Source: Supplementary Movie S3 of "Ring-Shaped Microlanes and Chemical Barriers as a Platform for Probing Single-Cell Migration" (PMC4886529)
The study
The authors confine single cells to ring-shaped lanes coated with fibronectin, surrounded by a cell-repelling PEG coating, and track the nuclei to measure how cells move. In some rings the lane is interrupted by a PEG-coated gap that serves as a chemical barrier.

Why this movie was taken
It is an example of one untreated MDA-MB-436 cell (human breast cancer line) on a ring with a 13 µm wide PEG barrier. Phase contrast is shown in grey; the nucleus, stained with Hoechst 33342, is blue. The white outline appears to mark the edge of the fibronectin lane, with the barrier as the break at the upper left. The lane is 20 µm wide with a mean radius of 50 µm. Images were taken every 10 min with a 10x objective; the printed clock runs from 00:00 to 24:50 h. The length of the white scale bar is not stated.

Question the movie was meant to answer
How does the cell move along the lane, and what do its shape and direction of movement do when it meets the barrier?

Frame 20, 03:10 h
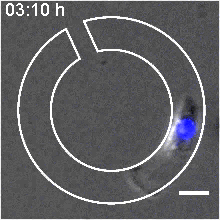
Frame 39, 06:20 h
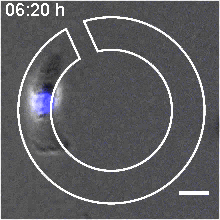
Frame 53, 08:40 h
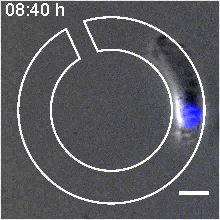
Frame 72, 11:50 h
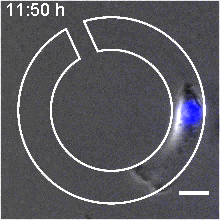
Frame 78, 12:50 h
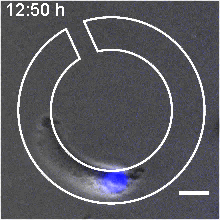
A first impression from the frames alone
The shuttling period lengthens at every cycle. Front contacts recorded in the notes are at 01:10, 05:00, 09:10, 13:40, 18:50 and 24:10. The intervals between them are 230, 250, 270, 310 and 320 min, so each is longer than the last although the path is the same. The slowing is in both phases. The first new protrusion appears about 50, 55, 60, 60 and 70 min after contact, and the stretch from first protrusion to next contact takes about 180, 190, 210, 250 and 250 min, the fourth including a failed lamellipodium. The summary noted only slower turning, and that series was not strictly ordered. If real, the cell behaves like an oscillator that gradually slows. Candidate causes are cell growth, cell-cycle progress, light or Hoechst damage, medium ageing, or the cell altering its own track. It is one cell with five intervals.

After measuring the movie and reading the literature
One shuttling cell turns round more slowly
One breast cancer cell going back and forth between the two sides of a gap in its ring-shaped track took longer over its full cycle as 24 hours passed, and most of the added time was spent turning round at the gap; why is not known.

The needed test, turn time in many cells, cannot be run here: the movie shows one cell and five completed turns. In the only other barrier movie three reversals last 200, 160 and 280 min, not in rising order, and that cell speeds up. So this is a description of one cell, without a cause.

In that cell the cycle does lengthen. The nucleus passes the point opposite the gap at intervals of 259, 271, 294 and 322 min, 4 of 4 rising, and full periods grow from about 490 to 620 min. The reader's front contacts are close to mine, but the third may be one frame later, which makes two intervals equal.

The reader put the slowing in both phases. Running does slow a little, 5-6 min per run, without clear order; turning slows by 18-19 min per turn and carries 75-80% of the trend at 6 of 6 zone sizes. The turns are strictly ordered in 4 of 6 symmetric zones; in the other two the fourth turn is slightly shorter than the third. Speed over the whole track stays at 51-53 um/h for three quarters and falls to 47 in the last. Within the turn the wait for a new protrusion is nearly constant, 50-65 min by eye, while the time from protrusion to departure of the nucleus goes from 44 to 103 min. The reader counted this stretch as running.

Evidence against a smooth trend: time spent nearly still steps from 20 to 70 min and then stays, and how long the old front remains at the gap depends on threshold.

The nucleus is about half larger in mid-lane by the last pass, but at the reversals its area is not ordered, and cell length rises in order at only 1 of 4 thresholds. Growth or cell-cycle progress is therefore an untested idea, helped by a report that G1 cells outperform S/G2 cells in guided migration in a related line. Random variation between turns is the likeliest single account: the same laboratory describes reorientation times on short lanes as stochastic, about 100 min on average. Light or dye damage is possible for the late slowing, but S2 and S5 cells speed up.

All four main figures and the supplement text were read; none shows turn time against time. What remains new is a drift in five turns of one cell, of low interest until counted in many.

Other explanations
(1) The cell changes state (nuclear growth, spreading or cell cycle) and becomes slower to leave the barrier. FOR: mid-lane nuclear area +47% and Hoechst signal +50%; G1 cells outperform S/G2 in guided migration in MDA-MB-231. AGAINST: nuclear area at the reversals is not ordered, length rises at 1 of 4 thresholds; everything rises with time; dye signal is uncalibrated and also rises in S5; no division seen; another report has S/G2/M more motile (abstract). Untested. About 0.28. 
(2) Photodamage, Hoechst load or medium ageing. FOR: imaging every 10 min with dye in the medium; bright granules late; last run and last-quarter speed lower. AGAINST: speed held for three quarters; S2 and S5 cells speed up. About 0.15. 
(3) The cell alters its track or leaves material at the ends. FOR: delay is at the ends. AGAINST: each end is visited alternately, yet A and B fall on one rising series. No label to test it. About 0.07. 
(4) Frame, clock or drift artefact. AGAINST: no repeated frames, fixed ring, regular clock in the frames viewed. About 0.03. Other 0.02.

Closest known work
PMC7153896 (opened, passages) is nearest: MDA-MB-231 cells shuttle quasi-periodically on short lanes in the same lab's assay; reversal time about 100 min on average, described as stochastic. Same: shuttling, end-zone reversal time. Left as new: only an upward drift over five turns in one cell; I did not find such a drift in the passages read, but did not read the whole paper or watch its video. PMC4886529 (source, opened): same movie, no time trend. PMC5997297 (opened, passages): cell-cycle effect on guided speed and persistence, no barrier reversals. PMC3875446 and PMC8595366: abstracts in search only, leads, not tests.

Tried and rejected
Claims dropped on checking: that running is flat (small, unordered slowing); that turn order is strict in every zone (4 of 6 symmetric zones); that the cell lengthens in order (1 of 4 thresholds; the 79-110 um series of a check came from one noisy threshold). The automatic front kymograph missed faint fronts, so contacts are by eye. Fixed-threshold nuclear area dropped because brightness rises too. Rear-dwell thresholds disagree. Slow-time count is a step, not a ramp. A slow-down common to all cells is contradicted by S2 and S5.

